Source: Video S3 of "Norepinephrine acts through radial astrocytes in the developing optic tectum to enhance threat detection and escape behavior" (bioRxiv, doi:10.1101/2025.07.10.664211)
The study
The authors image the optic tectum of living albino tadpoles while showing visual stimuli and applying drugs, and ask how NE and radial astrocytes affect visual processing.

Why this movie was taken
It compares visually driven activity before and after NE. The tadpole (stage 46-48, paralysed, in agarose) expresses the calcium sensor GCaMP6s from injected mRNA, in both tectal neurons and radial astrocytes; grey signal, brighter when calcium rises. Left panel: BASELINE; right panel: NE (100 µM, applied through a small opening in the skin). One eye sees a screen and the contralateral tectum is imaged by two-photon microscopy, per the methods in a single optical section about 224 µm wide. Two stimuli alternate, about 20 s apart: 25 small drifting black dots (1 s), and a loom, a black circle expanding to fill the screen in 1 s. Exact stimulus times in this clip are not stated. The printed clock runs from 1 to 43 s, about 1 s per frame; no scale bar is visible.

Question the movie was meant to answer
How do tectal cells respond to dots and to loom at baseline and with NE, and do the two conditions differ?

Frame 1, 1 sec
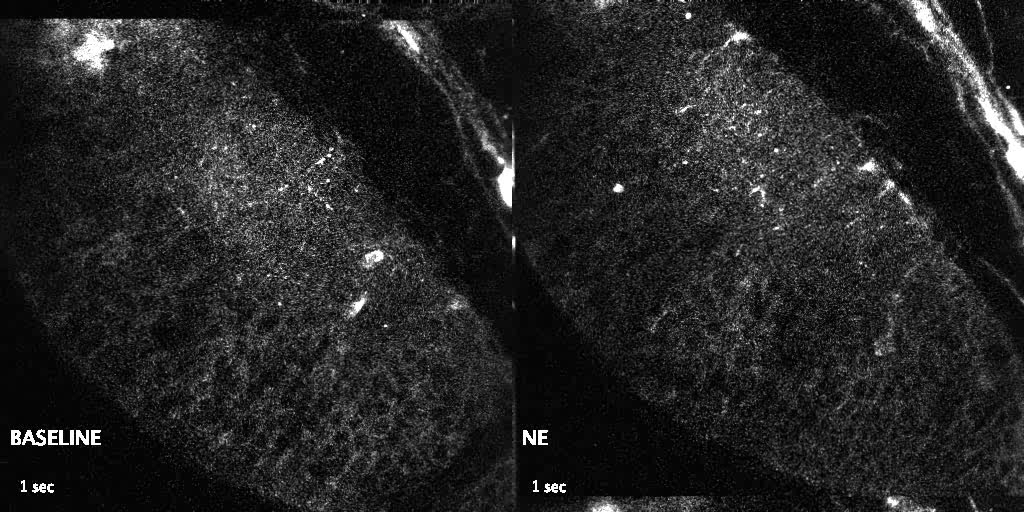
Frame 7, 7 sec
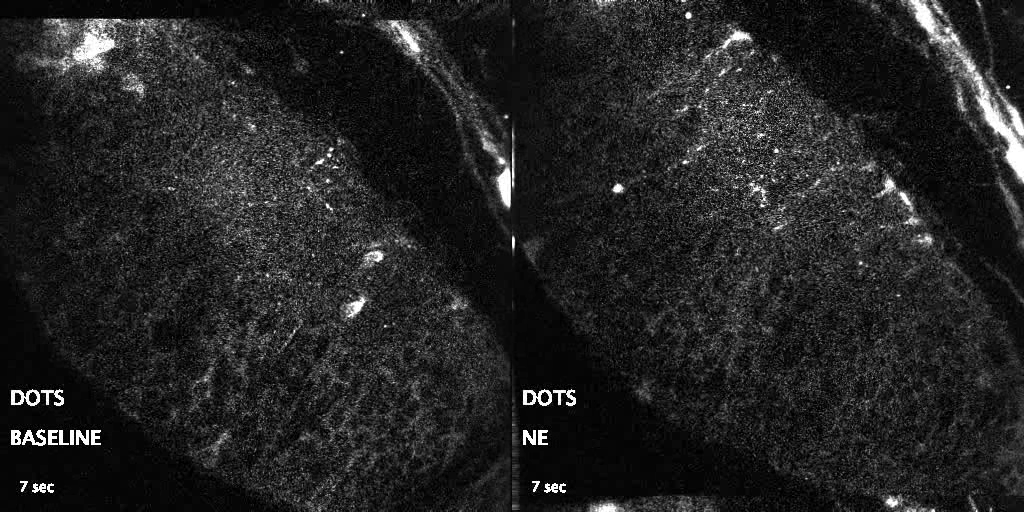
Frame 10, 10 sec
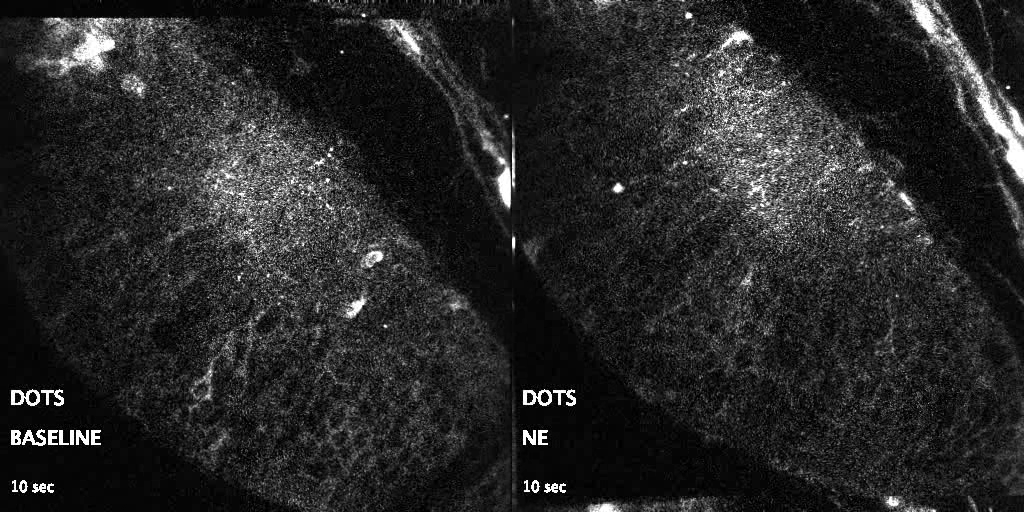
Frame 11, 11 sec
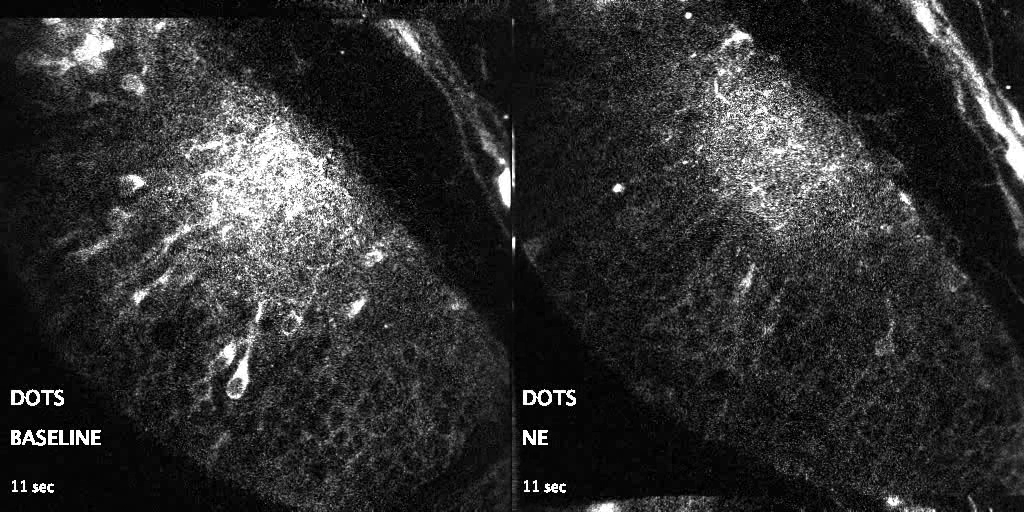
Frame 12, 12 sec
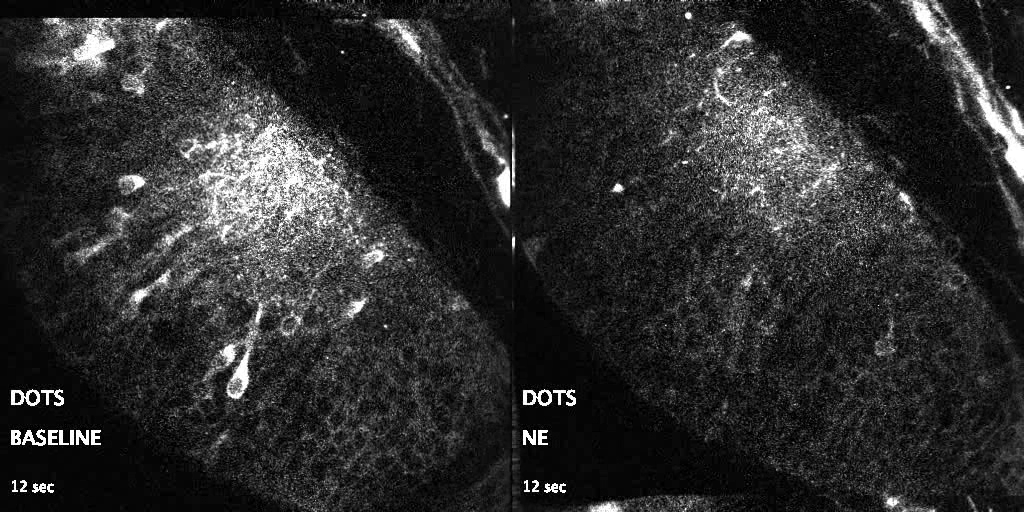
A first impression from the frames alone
Spontaneous somatic events are frequent at baseline and nearly absent with NE. Frames: at baseline, somata light up outside the population responses at about 3-5, 8-10, 18-22, 26-28 and 39-40 s. With NE the somatic layer is almost silent between stimuli, yet many NE somata brighten to the loom, so they carry working sensor. Inference: NE may suppress ongoing tectal firing, which would raise signal-to-noise for strong input. The notes treat these events singly and do not draw out this contrast.

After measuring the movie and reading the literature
Norepinephrine quiets resting tectal neurons (already reported)
Between visual stimuli, tectal nerve cells flicker less after norepinephrine while still answering a looming disc, but in this short clip the contrast rests mainly on one burst, and the source paper already reports the drop in spontaneous activity.

The first reader proposed that tectal cell bodies flicker often between stimuli at baseline and are almost silent with norepinephrine (NE), while still answering the loom. The contrast is there, but in this clip it is thinner than described.

What counts against it comes first. When Video S3 is cut into quiet windows, most of the difference lies in one baseline burst at frames 25-28 (28 of 556 tiles, against 0 of 587 with NE). Frames 4-8 and 17-24 differ little (6/3 and 12/8), and frames 38-42 go the other way (2/6). The reported 39-40 s events are mostly decaying loom responses, and NE has small onsets of its own. At low thresholds falls are as common as rises. The panels show different planes, so cells cannot be matched.

For larger events the direction holds: 13 of 54 candidate somata fire in quiet periods at baseline and 2 of 39 with NE. A difference remains after dropping each panel's two busiest frames. Loom brightens a similar share of cell-layer pixels in both panels, 16.0% and 15.7%, so the sensor works.

Video S2, without stimuli and nearly aligned, is a better test, though its answer depends on how sites are chosen. Sites taken from the static image fall from 79 to 29 events (26 of 60 down, 9 up), and the full grid from 1314 to 519. Sites chosen for being active in NE do not fall (47 to 60). My first count there, 125 to 34, was open to selection bias. Video S1 is under TTX and cannot test this.

The best explanation is that NE lowers ongoing tectal activity. My confidence rests mainly on the paper's animals: active neurons fall at rest in 11 (p=0.0009). Cause and mechanism are untested in these movies. The paper supplies them: prazosin prevents the fall, astrocyte activation mimics it, and excitatory release drops while excitability does not change. One caveat is that the adenosine A2a blocker alone already reduces active neurons, so a floor effect is possible. Better signal-to-noise is an inference; I did not measure it.

None of this is new. A section heading reports reduced spontaneous activity, Figure 1F,H plots it, Video S2 was made to show it, and Figure 2B shows darker gaps between stimuli. The text already links suppressed spontaneous activity to loom prominence. Suppression of spontaneous firing by NE is also known in visual cortex, and astroglial adenosine routes in fish and mouse. Baseline bursting is the one unreported detail, and one clear burst in one animal cannot support a claim.

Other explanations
1. Short-sample chance in S3: one baseline burst (28 vs 0 tiles at frames 25-28) carries most of the contrast, and frames 38-42 go the other way (2 vs 6). Against: after dropping the two busiest frames per panel, 2,916 vs 657 px; S2 grid agrees. About 40% as the main reason for the S3 size; under 5% for the effect in general.
2. Plane shift: the S3 planes differ, so different cells. Against: S2 is nearly aligned (2.9 px lateral shift), though axial shift was not measured. About 25% contribution in S3.
3. Order, rundown or adaptation: NE always follows baseline; no vehicle imaging movie. Against: S2 pixels rising >50% by thirds 0.70, 0.81, 0.74% at baseline and 0.47, 0.25, 0.25% in NE; the decline within NE fits slow drug action but also rundown. Paper: 5-HT and prazosin+NE do not lower active neurons. About 8%.
4. Lost sensitivity or display scaling: S3 F0 33.2 and 30.3 and similar noise, loom kept; S2 F0 59.3 and 58.9. Under 5%.
5. Stimulus tails: explain most of 39-40 s and perhaps some of 18-20 s, not 25-28.
6. ROI selection in S2: result depends on it. NE-chosen sites may include astrocyte processes, which were not separated.

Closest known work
Nearest is the source preprint (opened): same effect and same reading; it counts active neurons rather than events between stimuli. Nothing of substance is left as new.
PMC6435528 (opened): NE in V1 reduces spontaneous and evoked activity, discussed as signal-to-noise; mammalian cortex.
PMC12265949 (opened): zebrafish NE acts through astroglial ATP/adenosine to suppress swimming; hindbrain, not tectal spontaneous events.
PMC11142048 (opened): NE via astrocyte alpha-1 receptors and adenosine lowers release probability in mouse hippocampal slices.
PMC10089924 (seen in search, not opened): NE, astrocytes and cortical state in mouse visual cortex.

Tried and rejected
Threshold above quiet median: 33 vs 15 events at 5 SD, 39 vs 36 at 4 SD (no contrast), with frames 41-43 contaminated by loom decay. Replaced by onset detection.
First S2 ROI set (picked by maximum of either condition): 125 to 34 events, 40 down, 9 up. It is open to selection bias, so static-mean and grid sampling are now used: smaller fall, 79 to 29. Baseline-chosen sites gave 127 to 12 and NE-chosen 47 to 60, as selection bias predicts. S2 connected-blob counts fell only about twofold (370 to 197; 200 to 107; 91 to 50).
Falling-signal control: in S2 it nearly matches rises (grid 1122/415 falls vs 1314/519 rises), because transients decay; it cannot serve there as a pure noise estimate.
Matching S3 cells between panels rejected: different planes.

